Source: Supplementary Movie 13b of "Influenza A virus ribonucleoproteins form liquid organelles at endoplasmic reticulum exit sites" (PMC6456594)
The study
The authors look at the cytosolic inclusions that gather viral ribonucleoproteins (vRNPs: viral RNA, nucleoprotein NP and the polymerase PB1, PB2 and PA) in infected cells, and test how they behave in live cells when the surroundings change.

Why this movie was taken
It belongs to a set in which live infected cells receive regular growth medium, water (hypotonic shock) or 5% 1,6-hexanediol. Movie 13a is before and 13b after the addition; here the addition is regular growth medium, the comparison condition (the supplied description is cut off at this word, but the movie order and figure legend support it). An A549 human lung epithelial cell is infected with PR8 virus encoding PA-GFP (MOI 10) and imaged at 16 h post-infection. The single grey channel is PA-GFP, the tagged polymerase subunit, which marks vRNPs. One panel, one frame every 2.0 s; the printed clock, read as min:s, runs from 00:00 to 10:00. Scale bar 10 µm.

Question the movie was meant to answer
How are the PA-GFP signal and any inclusions distributed in the cell over time after regular medium is added?

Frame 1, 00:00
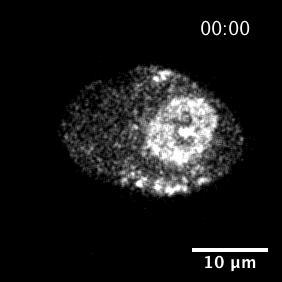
This A549 lung cell is 16 h into influenza infection, when viral genomes are copied in the nucleus and gathered in the cytosol. From other work, PA is imported already paired with PB1, carried by RanBP5, while PB2 enters separately (PMC4837377); the assembled polymerase copies the eight RNA segments, which NP coats to form vRNPs. Exported vRNPs bind Rab11 recycling membranes and collect in cytosolic inclusions near ER exit sites (PMC10695400), where segments probably meet before going to the plasma membrane for budding.

PA-GFP here fits that late stage. The nucleus, about 9 µm across, holds the strongest signal, combining newly imported polymerase with vRNPs not yet exported; the label cannot separate them. PA-GFP is sparse in a few rounded nuclear areas, probably nucleoli, with a dense patch between them. The cytosol carries a dim, grainy pool, and roughly a dozen bright inclusions, about 1 µm or less, some touching, line one long margin beside the nucleus, with a smaller cluster at the margin on the nucleus's other side. The same two margins already carry inclusions in the minute before the addition (Movie 13a).

Regular medium has just been added, so the cell receives the disturbance of addition without osmotic dilution or hexanediol. If inclusions depend on their chemical surroundings, they should persist here while still moving and exchanging material; dissolution would implicate handling or imaging itself.

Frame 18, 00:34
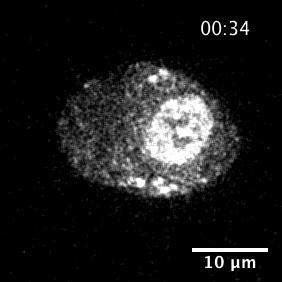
The vRNP inclusions survive the medium addition, and those on the richer margin already behave in two ways. The largest body, at the cell edge beside the nucleus, stays at one site throughout. A few µm farther along, separate granules draw into a stretched, bent group by about 00:22, then into a more compact body by 00:34, leaving fewer, larger clumps there. At the opposite margin, one patch lengthens and resolves into two touching or neighbouring bodies. From other work, inclusions fuse, divide and slide along ER, with Rab11 membranes hopping on and off microtubules (PMC10695400); that probably underlies these changes, though clustering below the resolution limit or drift through focus could look the same.

The cell keeps its outline and its length of about 24 µm, so there is no sign of osmotic swelling, and the nucleolus-like gaps remain. PA-GFP jumps within the first few seconds in nucleus and cytosol together, and background speckle rises too; import would be too slow and would not raise both, so a focus or display shift is likelier. Handling alone has therefore not dissolved the inclusions over these 34 s.

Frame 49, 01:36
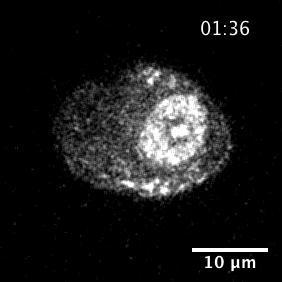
The vRNP inclusions keep reshaping without settling into one large body, yet the largest holds its site. Along the inclusion-rich margin, the group a few µm from the cell-edge body stretches by 00:44 and is compact by 00:54. By 01:16 it and the cell-edge body are two elongated bodies almost joined by a thin neck; by 01:26 both are smaller, among several pieces, and by 01:30 the group is compact again. The clumping seen by 00:34 was therefore reversible, not steady growth. The cell-edge body shrinks but stays within about 0.3 µm of its place relative to the nucleus, as though tethered. Soft, liquid-like inclusions pulled by Rab11 membranes and the cytoskeleton could behave this way, but granules sliding past one another or through focus could too. Thin streaks from 01:16 follow the cell edge, perhaps inclusions flattened against cortex or ER.

At the opposite margin, the main bright body persists past 01:20, then looks like smaller, dimmer spots by 01:36. The cytosolic pool does not brighten, so there is no sign of general dissolution. Nuclear PA-GFP dims by nearly a tenth and the cytosol slightly with it, so bleaching or focus explains this better than vRNP export; the dense patch persists. Cell length is 23–24 µm.

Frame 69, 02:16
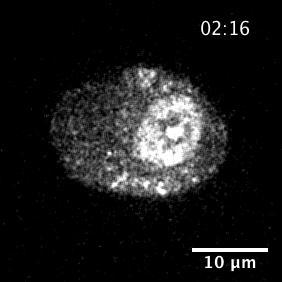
The vRNP inclusions remain condensed while one group keeps joining and separating, so more than two minutes in regular medium has not dispersed them. Along the inclusion-rich margin, the body a few µm from the cell-edge one is compact by 01:50, draws into a bent strand by 01:56, separates into distinct granules by 02:02, and is a bent chain reaching into the cytosol by 02:16. Repeated cycles within seconds favour granules being tugged and regrouped, probably on Rab11 membranes, over one-way fusion; whether material really merges is unresolved. The cell-edge body goes through none of these cycles: smaller than in the first minute, it stays compact at nearly the same site, so neighbouring inclusions differ in how firmly they are held. The thin edge streak has given way to rounder spots, so it was no fixed, flattened structure, although a focus shift could contribute. A small bright granule appears deeper in the cytosol at 02:16, but its route there is not visible.

At the opposite margin, small granules persist around a dimmer centre. The dense nuclear patch looks rounder, but the nuclear edge is less sharp, so this may be focus. Cell length holds at about 23–24 µm.

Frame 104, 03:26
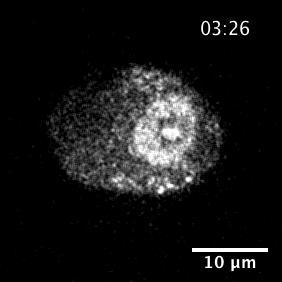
The vRNP inclusions stay condensed but become fewer and fainter. Signal in bright spots along the richer margin falls by about half over this interval, relative to the cytosolic pool, and the opposite margin fades similarly. The pool does not brighten, while the sections of cell and nucleus both get slightly smaller, so a shift of focal plane or a change of cell shape is at least as likely as dissolving; some real loss cannot be excluded.

The bent chain gives way to separate rounded granules by 02:28. The long-lived cell-edge body thins from 02:30 and is hardly visible at 02:40, is elongated at 02:52 and compact by 03:02, then sits beside a neighbour at 03:26. Its return within about 0.5 µm of its old site suggests an inclusion held there, probably by ER or cortex, moving through the focal plane rather than dissolving and reforming, though repeated arrivals are possible. The deeper granule is gone by 02:20, so it was either mobile or briefly in focus.

At the opposite margin, spots form a curved strand by 02:52 but only a grainy patch by 03:26. Nuclear PA-GFP dims without a matching cytosolic rise, which argues against net export. The dense nuclear patch persists, at times ringed by PA-poor space, so it may lie within one nucleolus-like region rather than between several.

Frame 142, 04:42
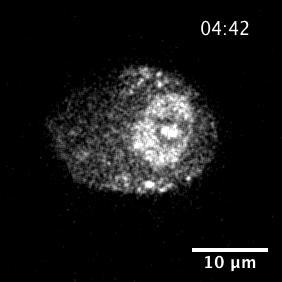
The vRNP inclusions continue to regroup without dissolving, and the cell-edge site is emptied and then filled again. Along the inclusion-rich margin, granules line up into a bent strand at 03:38 that breaks into patches by 03:52. The cell-edge body that had lasted, with one brief fade, since the start disperses or leaves focus by about 03:46. From about 04:02 another gathers roughly 1 µm farther along the edge, is compact by 04:16 and stays there, about 1 µm across, through 04:42. It may be the same material regathering, smaller granules collecting or a body coming into focus; no merger is resolved. The loss and return within 20 s suggest that this stretch of margin is a preferred place, probably near ER or cortex, rather than that one inclusion is permanent. Farther along this edge, a small inclusion dims and brightens around nearly the same site, also as if held, while others are moved.

At the opposite margin, the grainy patch becomes short strands, then discrete round granules by 04:16, so the loss of spots at 03:26 was not lasting dispersal. The dense nuclear patch keeps its position within a PA-poor ring, strengthening the single nucleolus-like region reading. The cell, about 22–23 µm long, shows no swelling.

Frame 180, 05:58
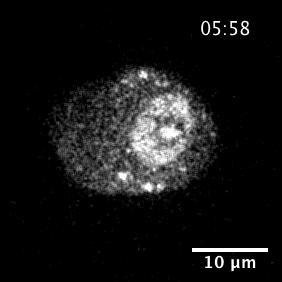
The vRNP inclusions stay condensed, and a second lasting accumulation re-forms along the inclusion-rich margin, in the region that held a bright body during the first two minutes. The faint, grainy patch about 3–4 µm from the cell-edge body becomes a bright streak from about 05:00, shrinks to a small granule by 05:20, and is a bright body of about 1 µm by 05:46 that remains at 05:58. Its site barely moves throughout, so small vRNP granules probably gather at a fixed place, perhaps an ER region, rather than one large inclusion travelling in. Movement into focus could also brighten it.

The cell-edge body holds its site but not its form: compact at 04:54, it becomes lobed, then a dimmer strand by 05:46, and ends as two neighbouring granules. Local tethering therefore does not make an inclusion rigid, though whether it split or loosened into pre-existing granules is unresolved.

At the opposite margin, a compact granule brightens at the cell edge from about 05:34, while a smaller one nearer the nucleus has kept its place for more than a minute, so sites may be held on this side too. The cytosolic pool, nuclear dense patch and cell length (about 22 µm) hold steady.

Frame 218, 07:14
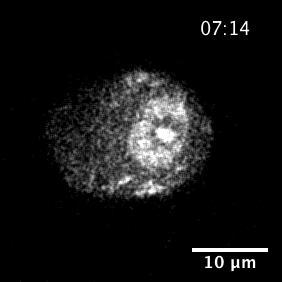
The vRNP inclusions remain condensed past seven minutes, and anchoring again proves compatible with changing shape. The second accumulation keeps its site and compact form, about 1 µm across, through 06:48, loosens by 07:02 and is an oblique streak from 07:04 to 07:14. A body lasting about a minute but deforming within some 15–25 s fits soft material, or a granule cluster, pulled along ER or Rab11 membranes. Its neighbour at the cell edge changes faster: two granules become a flattened row by 06:36, then a broad, irregular patch at 07:14. Because the streak is seen in frame after frame and the dense nuclear patch stays compact, brief motion blur does not explain it, although a focus change could contribute.

At the opposite margin, two granules about 2 µm apart, one at the edge and one nearer the nucleus, keep their places for most of the interval, then weaken together into dim texture by 07:14. A small granule stands out deep in the cytosol only at 06:24, so it was either mobile or briefly in focus. The cytosolic pool does not brighten, and cell length is 21–22 µm, so neither dissolution nor swelling is evident.

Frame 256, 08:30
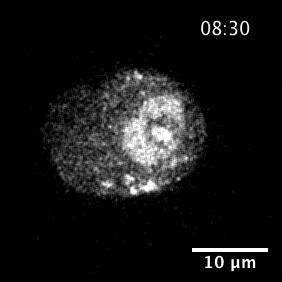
The vRNP inclusions remain condensed at eight and a half minutes, and the drawn-out shapes at 07:14 prove transient: by 07:26 the cell-edge patch and the oblique streak are both compact. The streak had lasted some 15 s, so this is a change in the inclusion or its depth rather than a blurred frame; soft bodies relaxing after a pull, granules regrouping or a slow focus shift would all fit.

The cell-edge body then holds its site while its parts rearrange: two rounded bodies at 07:52, one oval at 08:04, a short row at 08:18. The second accumulation fades after 07:28, is back near its former site by about 07:56, and after 08:16 spreads and shifts about 1 µm along the margin, away from the cell-edge body. By 08:30 it is a loose cluster, with another lying between the two. These returns support preferred regions, probably ER-associated, that outlast any one cluster, though an inclusion moving through focus would look similar.

At the opposite margin, a row at 07:40 gives way to a compact granule by 08:04, then a smaller one. Small granules also recur between there and the nucleus until 08:18. The cytosolic pool does not brighten, the dense nuclear patch persists, and cell length is 21–22 µm.

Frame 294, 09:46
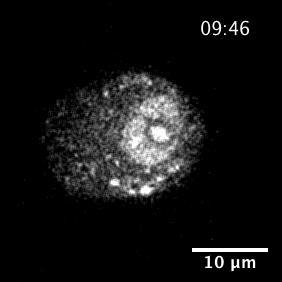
The vRNP inclusions remain condensed almost ten minutes after the addition, so handling and imaging alone have not dispersed them, as the comparison condition needed to show. The cell-edge body is the most durable: it keeps roughly its site while changing from a flattened row at 08:42 to a bent streak at 09:08 and a compact body about 1–1.5 µm long at 09:46. Its persistence supports local holding, probably by ER or cortex, of material soft enough to deform.

About 4 µm away, the other accumulation shrinks by 08:56, spreads into a row of granules by 09:20, is barely visible at 09:34, then is compact again at 09:46. Regathering at a preferred site or movement through focus would both fit. Between this margin and the nucleus, small granules form a broken chain by 09:46, perhaps lined up along ER or cytoskeleton.

The opposite margin keeps only small, changeable granules. The cytosolic pool does not brighten, the dense nuclear patch persists, and cell length holds near 21–22 µm.

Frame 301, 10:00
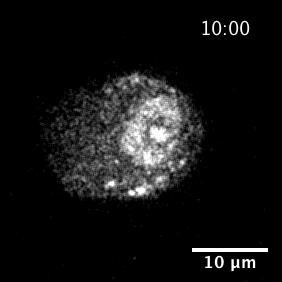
The vRNP inclusions end ten minutes in regular medium still condensed, and two neighbours draw together without visibly fusing. The cell-edge body and its small companion sit nearly 2 µm apart, centre to centre, at 09:46; by 09:54 their edges almost touch, and at 10:00 the centres are about 1.1 µm apart and still distinguishable. The companion keeps its place while the larger body moves toward it. They may be tethered on separate Rab11 or ER membranes, or be merging too slowly to see here; the label cannot decide.

The other accumulation dims at 09:50, is compact again by 09:56 and becomes an oblique, two-part body at 10:00, all near one site. The granule chain along the flank between margin and nucleus loosens into scattered spots by 09:52, weakening my suggestion that it followed a stable ER or cytoskeletal track.

PA-GFP remains strongest in the nucleus, the cytosolic pool stays dim and the cell does not swell. In this cell, then, medium addition and imaging leave inclusions present and rearranging, but fewer and fainter than in the first minute. Only a loss clearly greater than this partial fading could be assigned to water or hexanediol.

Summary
In the infected nucleus, the viral polymerase copies the genome segments, which are packaged with NP as vRNPs. From other work, exported vRNPs gather with Rab11 membranes near ER exit sites (PMC10695400) before budding. PA-GFP shows nuclear and cytosolic stages here, but cannot separate free polymerase from vRNPs.

At 00:00 the nucleus is PA-rich, the cytosol has a dim pool, and bright inclusions line two opposite margins. Over ten minutes inclusions persist but regroup within seconds. The largest body sits at the cell edge from the start, is briefly lost near 02:40 and 03:50, and each time returns within about 1 µm. A second accumulation, 3–5 µm away, repeatedly draws out and regathers: a bent chain by 02:16, a compact body again by 05:46, then further fading and return. At 10:00 two neighbouring bodies nearly touch without visibly fusing. Bright-spot signal falls by about half between 01:30 and 03:30, then stays fairly level; the opposite margin keeps only small granules. Nuclear and cytosolic PA-GFP dim together by about 15–20%, so bleaching or focus is likelier than net export. The cell shortens from about 24 to 21 µm.

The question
After regular medium is added, PA-GFP stays strongest in the nucleus, with a dim cytosolic pool and discrete inclusions concentrated at one margin. The frames at 00:00, 02:16, 04:42, 08:30 and 10:00 show this clearly for this cell: there is neither general dissolution nor growth into one large body. The cell-edge group, which the authors box at 00:02, 02:42, 05:18 and 07:58, is present near the same place throughout.

As a control the movie is useful but partial. The pre-addition movie (13a) shows inclusions on the same margins. In the two other after-addition PA-GFP movies (14b and 15b, by their order probably water and hexanediol), bright cytosolic spots fall to about a third or less within roughly four minutes. Here about two thirds of the countable spots remain. The early fading matters, because some loss of spots occurs without either treatment. This is one cell, apparently in one optical plane, with a saturated display. It cannot establish that the inclusions are liquid.

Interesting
First, the main accumulations keep roughly the same place relative to the nucleus while both shift about 3.7 µm. Inclusion sites may be tethered to ER around the nucleus, or the whole cell may simply drift. Confidence is good for the position, low for tethering. Co-imaging ER exit sites and Rab11 in fast 3D would test this, with nocodazole to ask whether microtubules move material between sites; the study's nocodazole movies report reduced inclusion movement.

Second, a PA-dense patch persists within a nucleolus-like, PA-poor region. It is already there before the addition, so medium did not induce it. It could be a site of polymerase or vRNP accumulation, or a gap between nucleoli. In other cells polymerase subunits and NP are found in nucleolar fractions early in infection (PMC8725578). Its persistence is fairly certain, its identity is not. Nucleolar markers, NP staining, viral RNA FISH and photobleaching would help.

Third, the cell shortens by about 10–15%, and the nucleus narrows from about 8.3 to 7.2 µm, each losing about 15% of its section area. The cell may be rounding late in infection, contracting after handling, or shifting through the focal plane; the last would also help explain the early loss of bright inclusions. Confidence in the cause is low. A membrane marker and volume imaging, in infected and uninfected cells with and without medium addition, would distinguish these.

